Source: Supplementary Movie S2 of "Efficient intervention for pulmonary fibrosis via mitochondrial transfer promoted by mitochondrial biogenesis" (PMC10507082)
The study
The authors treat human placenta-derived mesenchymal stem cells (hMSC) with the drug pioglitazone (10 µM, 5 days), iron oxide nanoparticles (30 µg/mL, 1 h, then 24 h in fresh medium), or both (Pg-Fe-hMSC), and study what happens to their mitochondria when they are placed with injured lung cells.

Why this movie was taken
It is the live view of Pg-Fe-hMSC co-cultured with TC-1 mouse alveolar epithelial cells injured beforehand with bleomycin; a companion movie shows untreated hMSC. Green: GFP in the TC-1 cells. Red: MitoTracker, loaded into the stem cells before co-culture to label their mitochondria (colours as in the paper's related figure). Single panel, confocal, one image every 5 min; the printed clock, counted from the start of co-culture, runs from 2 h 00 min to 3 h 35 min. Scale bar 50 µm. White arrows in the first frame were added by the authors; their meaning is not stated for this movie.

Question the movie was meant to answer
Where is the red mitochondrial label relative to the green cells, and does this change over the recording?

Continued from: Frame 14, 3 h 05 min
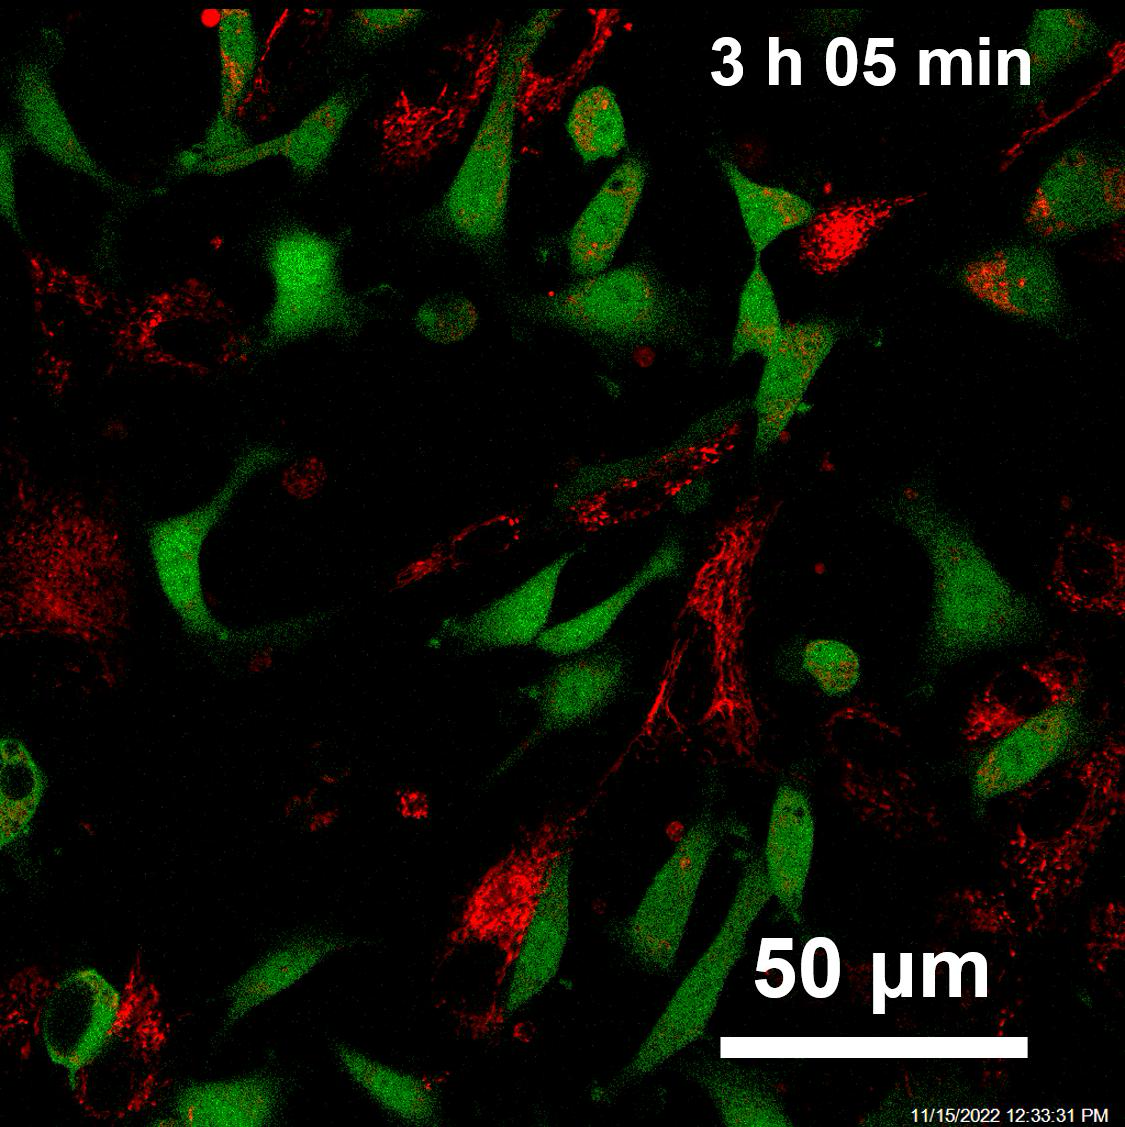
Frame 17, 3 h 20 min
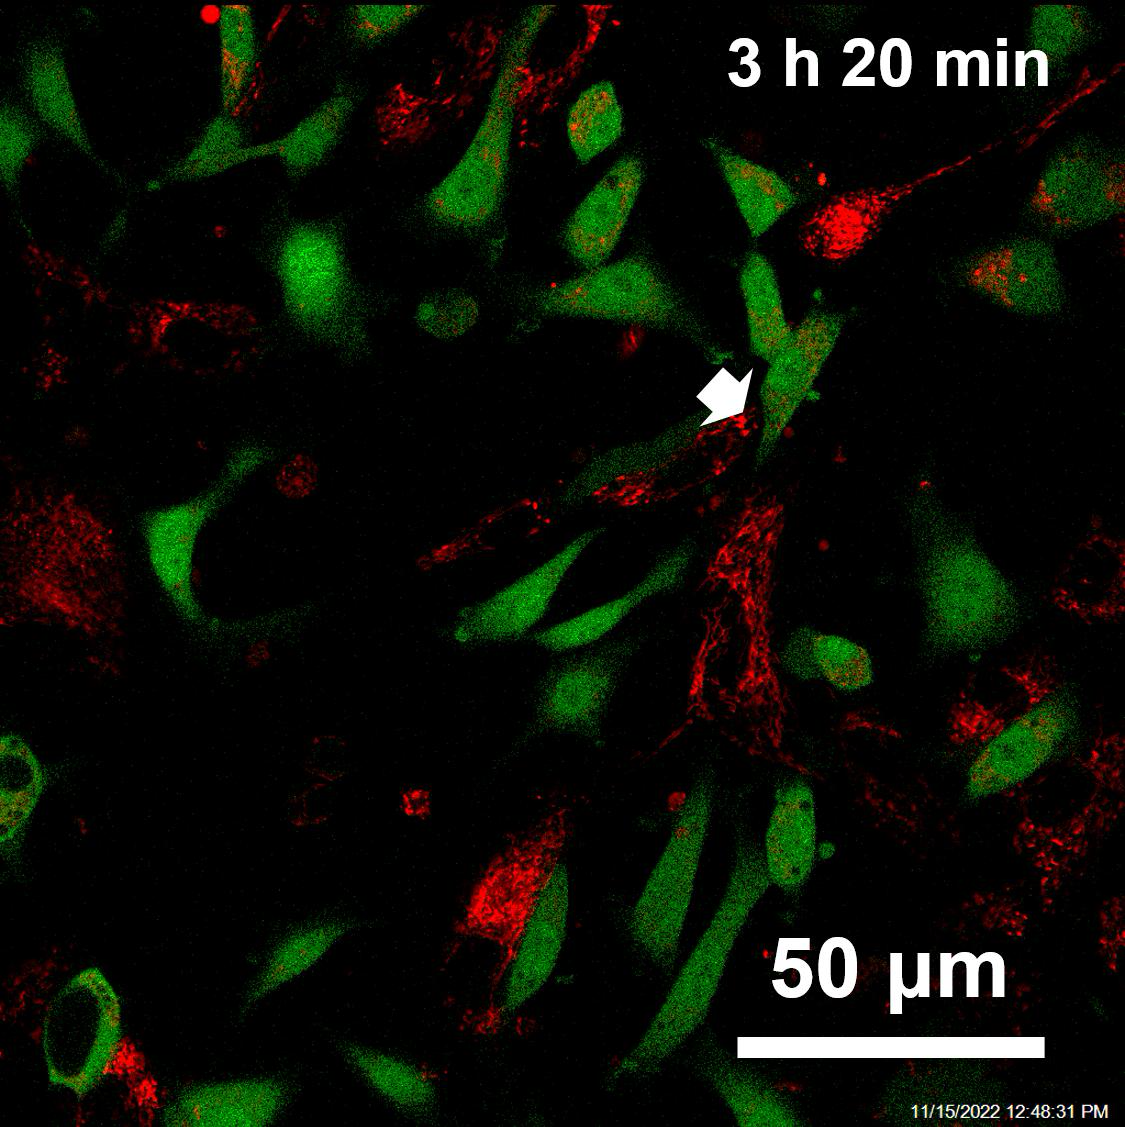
The spindle-shaped stem cell has brought its mitochondria almost to the flank of the older TC-1 cell in the touching pair. Most of the approach is over: the gap is about 2 µm by 3 h 10 min and only slightly less, if at all, by 3 h 20 min, when the authors' arrow marks it. Contact might permit exchange, but these mitochondria stay outside that cell's GFP border, so this is approach, not transfer. Puncta already lay inside that part of the TC-1 cell before the tip arrived.

The central stem cell continues withdrawing. Its strand spans toward the lower stem cell through 3 h 10 min, is faint at 3 h 15 min, and at 3 h 20 min is a shorter stub that no longer reaches across. Shortening of this kind fits detachment and recoil. The compact stem cell now connects visibly to a long mitochondrial process leading away from the adjacent TC-1 sister, whose edge pulls back a little.

The dense clusters lose about 40% of their signal between 3 h 15 and 3 h 20 min, but stem-cell label across the field falls too, so focus explains most of it. In the TC-1 cell below the central stem cell, the compact spot persists near the upper tip, again separate from the body outside. Its presence since the start supports lasting label in or on that cell.

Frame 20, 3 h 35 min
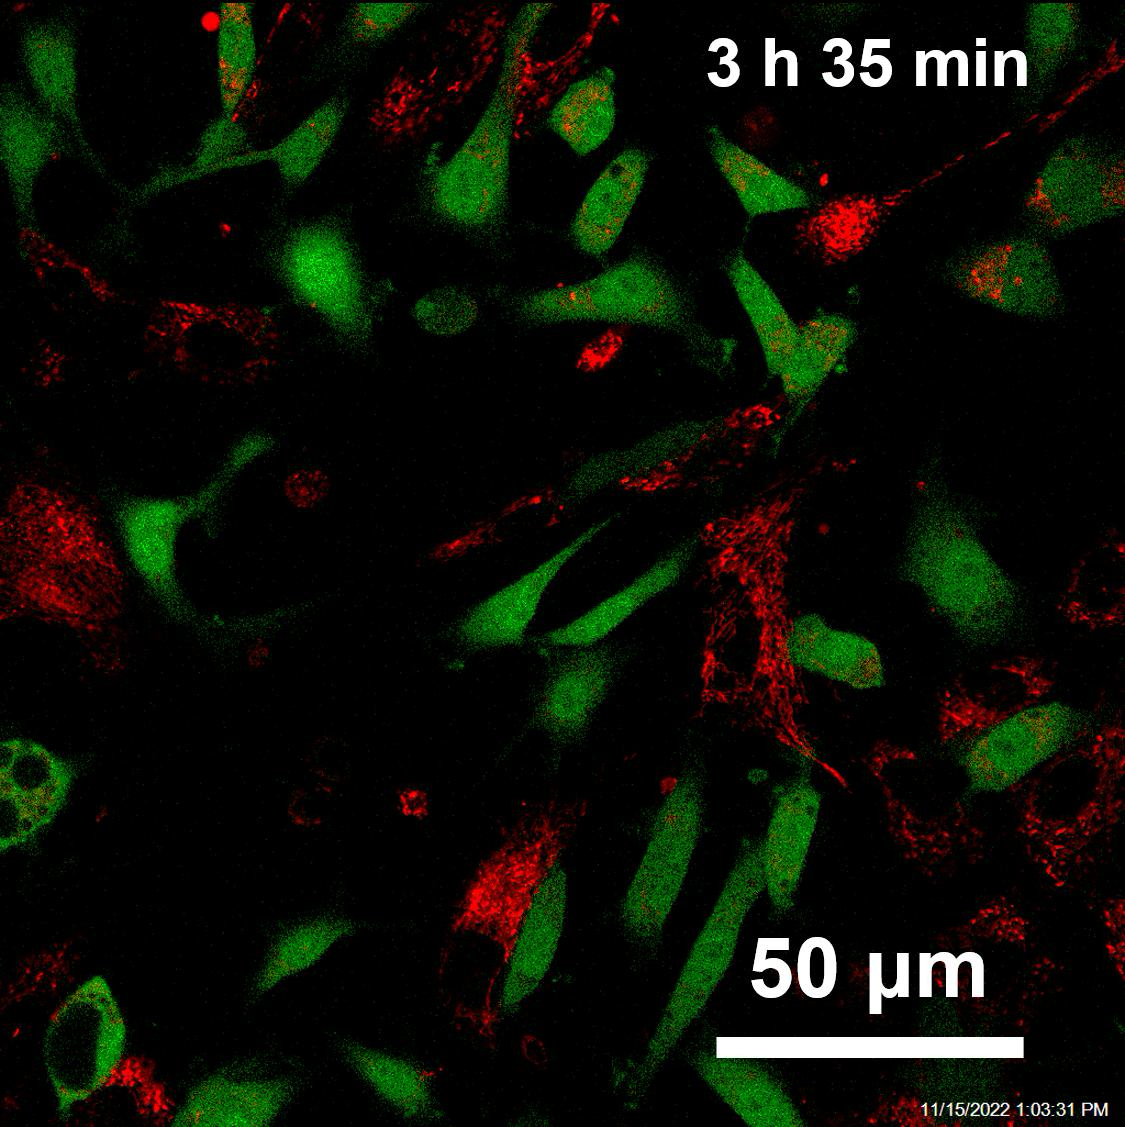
The central stem cell is reshaping rather than simply withdrawing. It pulls in one basal corner, where the last labelled stub is gone by 3 h 30 min, and gathers mitochondria into a tapered bundle at the other, probably along microtubules in a forming or newly filled process. The bundle passes the tip of a TC-1 cell, but its label stays outside most of the GFP. The lens-shaped TC-1 cell has stopped rounding: it extends an edge and touches the central stem cell's flank from about 3 h 25 min. Its main cluster of puncta stays at the opposite pole, so that label did not come from this contact.

The spindle-shaped stem cell keeps mitochondria massed beside the older TC-1 cell. At 3 h 25 min the authors' arrow points to label just inside the TC-1 flank, but similar puncta were there before contact. The TC-1 body then shortens away and only a thin tail adjoins the tip. The bridge between the TC-1 sisters thins and lengthens to about 8 µm without breaking visibly.

The two dense clusters keep their places but stay dim, at under half their starting signal. Stem-cell label has also fallen, so focus and possibly bleaching are likelier than loss. Over the whole recording, label persists in or on several TC-1 cells. This fits transfer before filming, but no handover is traceable and the labelled share of TC-1 cells does not rise.

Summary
Human stem cells and bleomycin-injured TC-1 cells share a crowded, motile culture. MitoTracker-labelled mitochondria form networks around the stem-cell nuclei and extend into processes, while GFP marks the TC-1 cells. In other co-cultures, contacts, nanotubes or vesicles can carry mitochondria to stressed cells.

At 2 h 00 min, most label is in stem cells, but two neighbouring TC-1 cells already hold dense clusters and several others hold puncta. Both patterns persist to 3 h 35 min, though dimmer; in the lower dense cell, label lies to one side of the probable nucleus by 2 h 25 min.

The central stem cell withdraws a long, mitochondria-filled process, by some 15 µm before 2 h 25 min and about 20 µm more between 2 h 35 and 2 h 45 min. It then narrows its base and gathers mitochondria into a bundle at another corner by 3 h 30 min. A spindle-shaped stem cell brings mitochondria to within about 2 µm of a TC-1 flank by 3 h 10 min. A TC-1 cell appears to divide at about 2 h 05 min. Contacts thus form and dissolve within tens of minutes, without visible handover.

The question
The movie answers the question partly. MitoTracker lies mainly in stem cells, often directly against TC-1 cells, and a minority of TC-1 cells show clear label within their GFP outline. The two dense clusters are the best evidence: they remain for the whole recording, and label avoids a round central area as cytoplasmic organelles would. Strong label covers about 6% of the GFP area at the start and 4% at the end, falling along with stem-cell label, so there is no sign of a rise. In the companion movie of untreated hMSC the same measure never exceeds 1%, and I see no cluster this dense; one field each cannot show that treatment is the cause.

The pattern fits transfer before 2 h. It does not establish route, timing or mitochondrial identity, because one focal plane cannot exclude overlying cells or engulfed debris, and MitoTracker can reach recipient cells without mitochondria [PMC10917768; PMC13030966].

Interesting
1. One rounded TC-1 body becomes two by 2 h 10 min; both re-spread and stay joined by a thin bridge from 2 h 40 to 3 h 35 min. Division is likely. Both sisters carry faint label away from the bridge, so inheritance could spread label without new transfer. A histone marker and earlier filming would test this.

2. Two TC-1 cells enclose large, rounded spaces that exclude GFP. One grows in mean width from about 6 to 9 µm, though focus may contribute; the other has several. They could be swollen endosomes, injury-related vacuoles or engulfed unlabelled cells. I am confident of the spaces, not their identity. Z-stacks with membrane, LAMP1 and nuclear stains, with and without bleomycin, would help.

3. Granular labelled bodies, about 6 µm wide, lie outside TC-1 cells. One stays behind as the crescent-shaped TC-1 cell's arm retracts by 3 h 05 min. They could be stem-cell fragments, large vesicles or dying cells. Their persistence is fairly certain, their origin unknown. A stem-cell membrane label and annexin V would help.

4. The lower densely labelled TC-1 cell's cluster becomes one-sided. Host microtubule transport or degradation could explain this, as could an overlying stem cell. My confidence in the mechanism is low. Genetically tagged donor mitochondria, Z-stacks, lysosomal labels and nocodazole could distinguish these.

